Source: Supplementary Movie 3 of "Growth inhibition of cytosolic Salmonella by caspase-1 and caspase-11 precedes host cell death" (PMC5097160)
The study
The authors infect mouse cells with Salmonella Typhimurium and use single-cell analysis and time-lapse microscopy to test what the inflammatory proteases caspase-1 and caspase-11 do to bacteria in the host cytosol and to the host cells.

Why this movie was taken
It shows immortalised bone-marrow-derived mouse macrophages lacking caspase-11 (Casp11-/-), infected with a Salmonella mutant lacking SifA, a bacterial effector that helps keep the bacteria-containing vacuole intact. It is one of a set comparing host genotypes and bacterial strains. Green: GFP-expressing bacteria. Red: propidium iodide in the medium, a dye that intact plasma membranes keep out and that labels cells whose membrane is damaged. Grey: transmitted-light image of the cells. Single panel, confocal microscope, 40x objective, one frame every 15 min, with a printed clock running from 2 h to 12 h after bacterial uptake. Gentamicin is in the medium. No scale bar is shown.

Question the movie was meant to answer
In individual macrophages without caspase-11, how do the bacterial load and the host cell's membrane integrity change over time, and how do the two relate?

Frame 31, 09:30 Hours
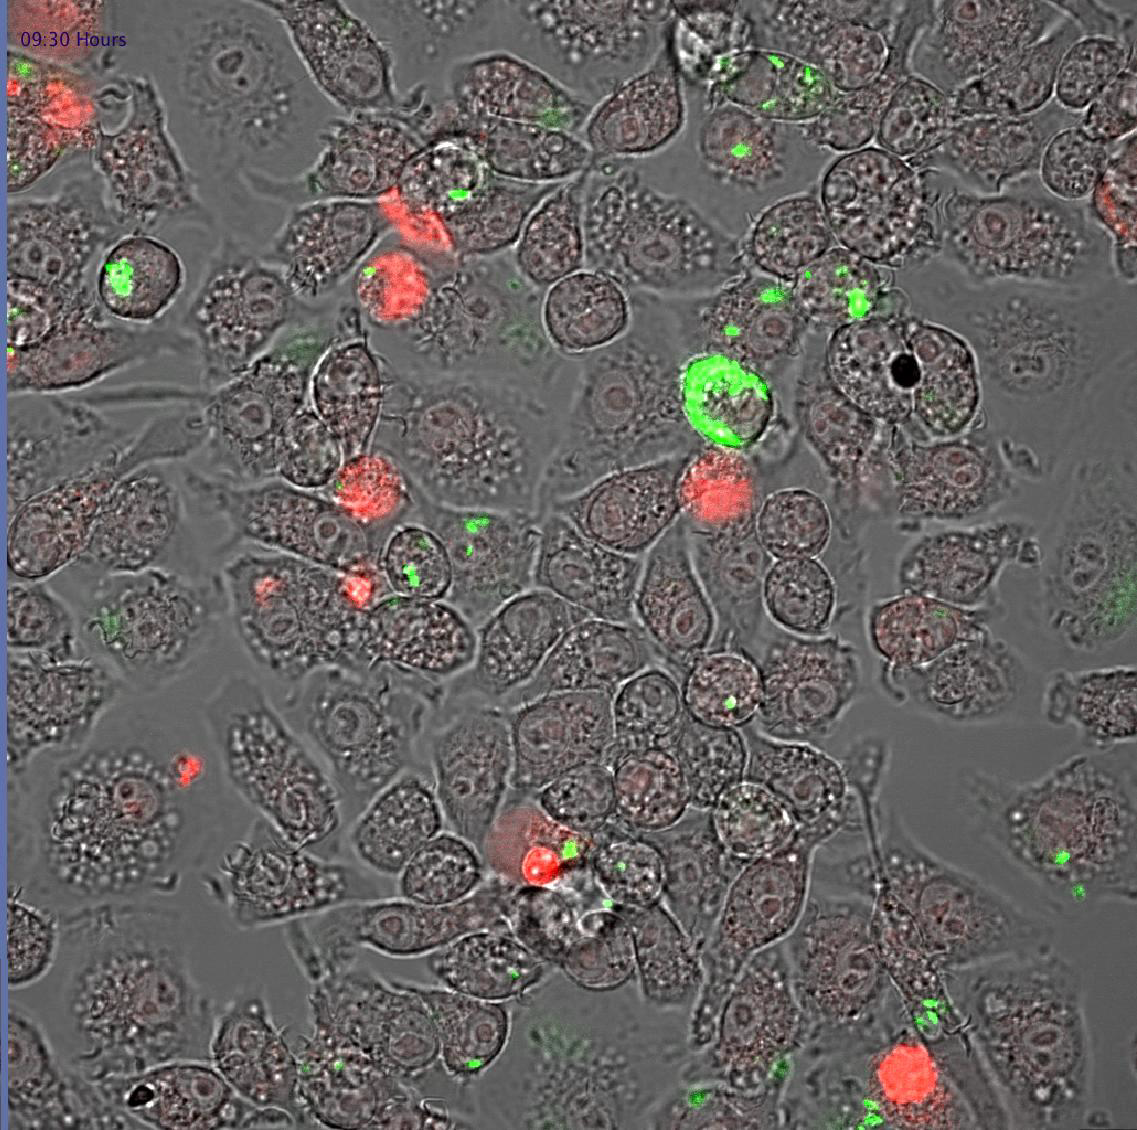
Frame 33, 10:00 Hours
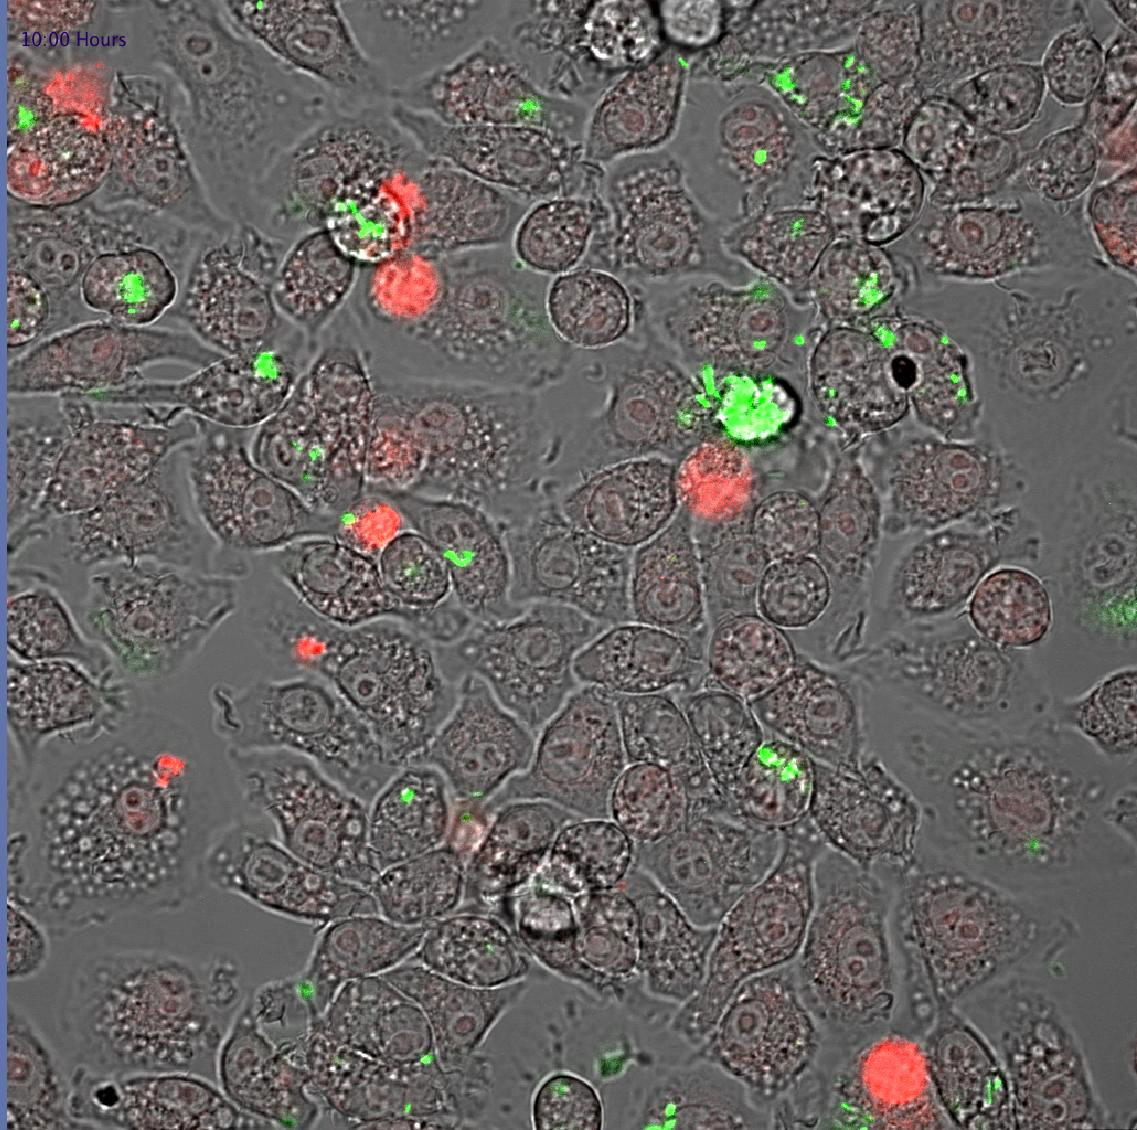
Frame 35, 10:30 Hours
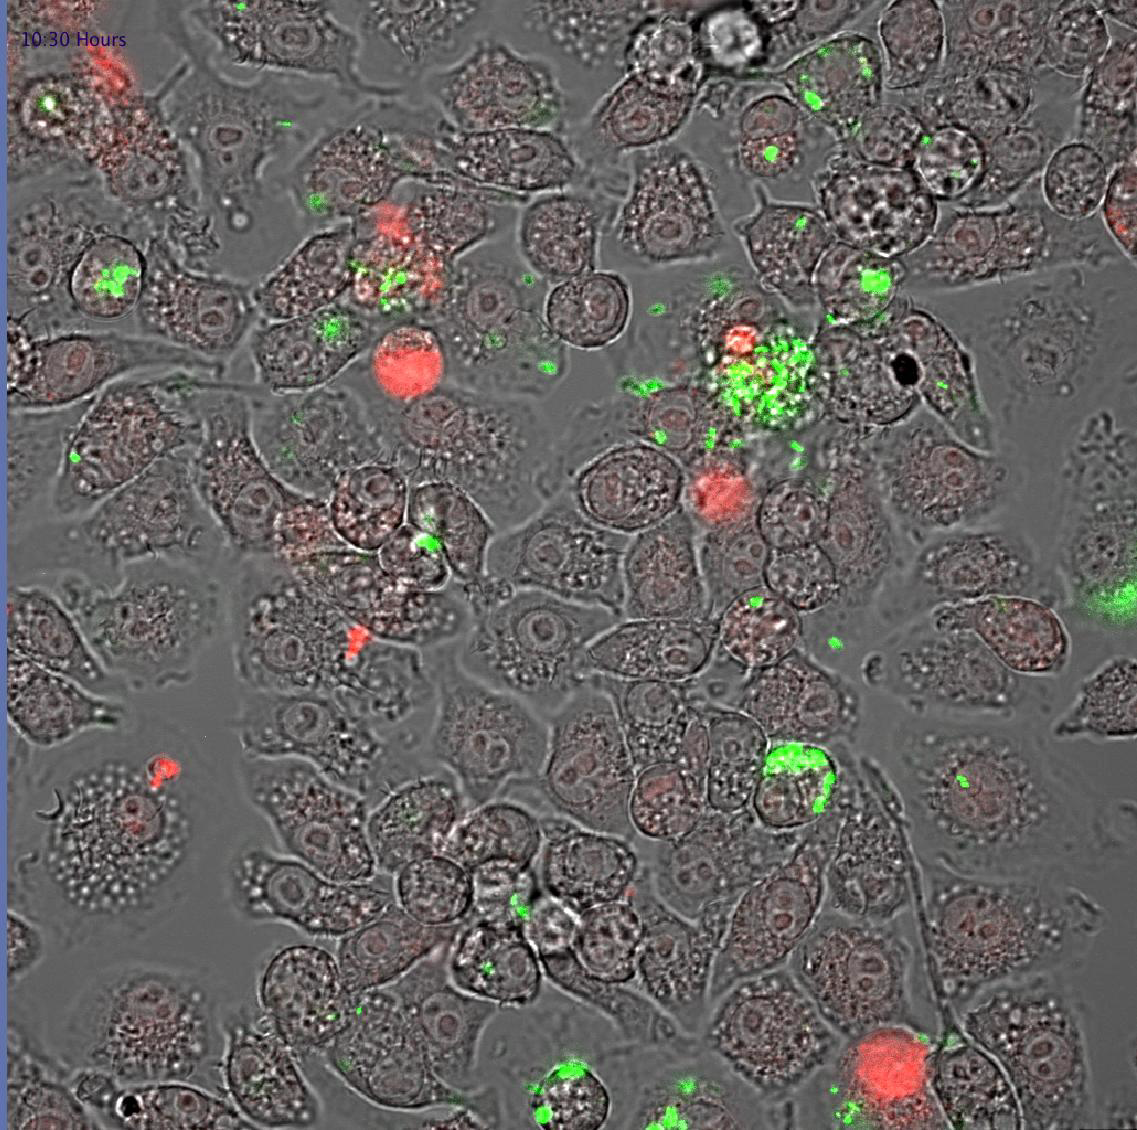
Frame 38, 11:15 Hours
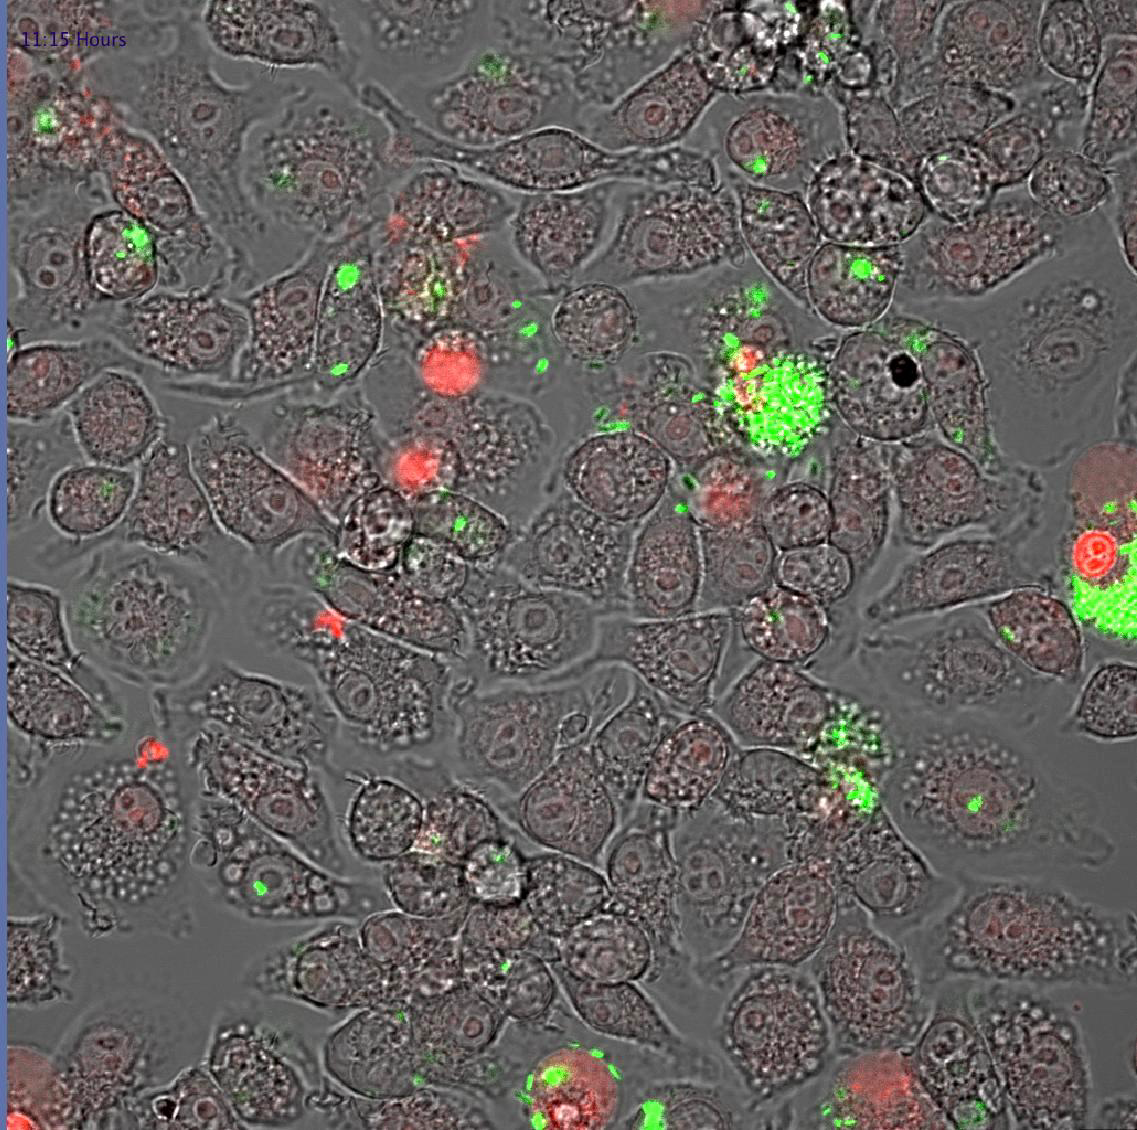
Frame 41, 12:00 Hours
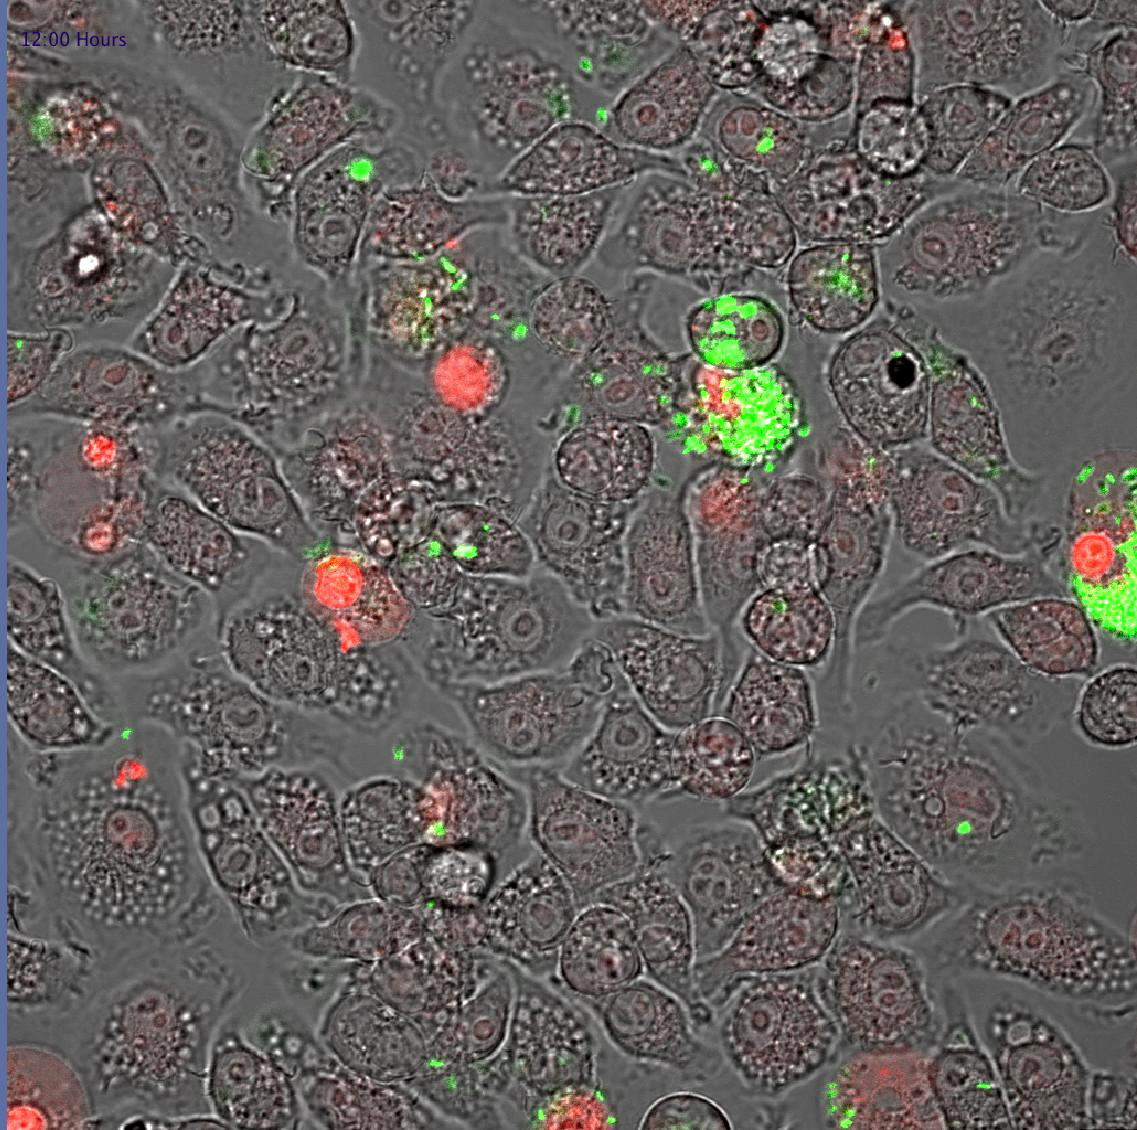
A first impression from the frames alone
Bacteria in a permeable corpse remain dense, and a touching intact macrophage suddenly gains a large load. After the central host breaks down by 10:15, scattered spots appear over its neighbours, and the GFP mass in the remains looks as dense or denser by 11:15-12:00 despite gentamicin. The macrophage above goes from a few spots at 11:15 to large patches, with a round shape and a dye-free nucleus, by 12:00. Replication alone would need an unusually fast rise, so transfer is plausible. Gentamicin should limit this, which suggests that the corpse matrix, or direct uptake from it, shelters bacteria.

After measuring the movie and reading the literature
Bursting host beside a suddenly bacteria-rich macrophage
In one event, a live macrophage touching a burst, bacteria-packed cell showed far more bacteria within an hour; some may come from the corpse, but the cell already carried bacterial signal and came better into view as it rounded up, so transfer is not shown.

Transfer and shelter cannot be tested in this movie: it has one optical plane, no marker of origin and no viability readout. What follows separates what is seen from that.

One caspase-11-deficient macrophage fills with Salmonella and breaks at 10:00-10:15, leaving a ball of green rods beside a PI-stained nucleus. Rods scatter over adjoining cells. A flat macrophage touching the remains gains green signal sixfold from 11:00 to 12:00 and ends round with an unstained nucleus. The first reader saw something real, once.

Three corrections apply. First, a blurred green patch is already at this neighbour from frame 29, before rupture; rounding can bring such material into the plane. Second, half the final signal lies away from the corpse. The other half does start near zero after rupture and begins at the interface, where separate rods are visible, so local uptake remains plausible. Third, the rise is not too fast for other causes: in Movie 4 a giant unstained macrophage over 200 px from any PI-positive object goes from nothing to 2860 pixels in an hour. Of two corpse-touching live cells examined, only this one gained from the contact side; the other began before its corpse existed, on the far side.

For corpses, 4 of 5 measured hosts keep dense GFP after rupture or PI entry, and one loses it completely. The central corpse swings 40% within 30 minutes, so 'denser' is unproven. Three steadier corpses end level with or below their peak, but all three rise first after PI entry, A by 66% and B by 35%. Rods also enter a bleb of one corpse. Brief growth or motility is therefore not excluded. GFP can persist in dead bacteria (established knowledge), so retention does not show survival in gentamicin.

The paper prints this event as its Casp11-/- example in Fig. 3g; the green neighbour is visible but unmarked, and the passages read do not discuss it. Nearest paper opened: PMC5319838, where macrophages internalise dead infected ones. Transfer of viable Salmonella between macrophages is reported in an abstract I did not open further (PMC4786427).

Judgement: earlier signal revealed and grown, plus some uptake or overlay at the contact face, about 50%; growth and focus alone 30%; mostly transfer 15%; overlay alone 5%. The value is a caution for scoring 'replication before PI', not a new mechanism.

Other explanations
(a) Own growth plus focus only: about 30%. For: 1 of 1 corpse-distant surging cell followed, a giant PI-negative macrophage in Movie 4, 212-324 px from the nearest PI-positive object, goes 0, 121, 1268, 2292, 2860 px at frames 37-41 (one free rod was near it, a check, so uptake there is not excluded). Other cells rise 2-4-fold, or about 10-fold when coming into focus, in three frames. Against: the contact-side rods. (b) Most of the load transferred: about 15%. For: timing, position, near-constant increments. Against: earlier signal, half on the far side, and the other corpse-touching cell examined began gaining before its corpse formed, on the far side. (c) Bacteria only above or below the neighbour: about 5%. Against: patches stay within the outline as it rounds. (d) Corpse matrix shelters live bacteria from gentamicin: untestable here; 1 of 5 measured hosts lost all GFP, leaving grey granular remains, though focus or dispersal could contribute, and a Movie 4 spindle host also lost much GFP on PI entry (by eye).

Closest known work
Nearest opened: PMC5319838 (passages): M. tuberculosis grows in dead macrophages, and others that internalise the dead infected cells die. Same: corpse as a source for the next phagocyte, by time-lapse. Differs: there uptake and growth in corpses were shown; here neither is. Left as new: only one possible Salmonella instance in a caspase-11-deficient line. Not opened, abstracts only: PMC4786427, viable Francisella and Salmonella transfer between macrophages by trogocytosis, conceptually nearest, but the donor here is ruptured; PMC12043706, the same process with many bacterial species, donor not killed; PMC10611922, pyroptotic corpses retain organelles; PMC3427505, single-cell Salmonella infection dynamics.

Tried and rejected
Corpse GFP as a growth measure: swings 40% between adjacent frames, saturated. Speed of rise as proof of transfer: a corpse-distant cell does the same. Movie 4 bottom-left cell as a repeat: gain starts before the corpse. Movie 1: rods appear over neighbours at frames 40-41, too late to follow. Failed and unused: focus gauge on the black particle; one Movie 4 box that missed its cell. No spliced or duplicated frames: differences 25-29 throughout.

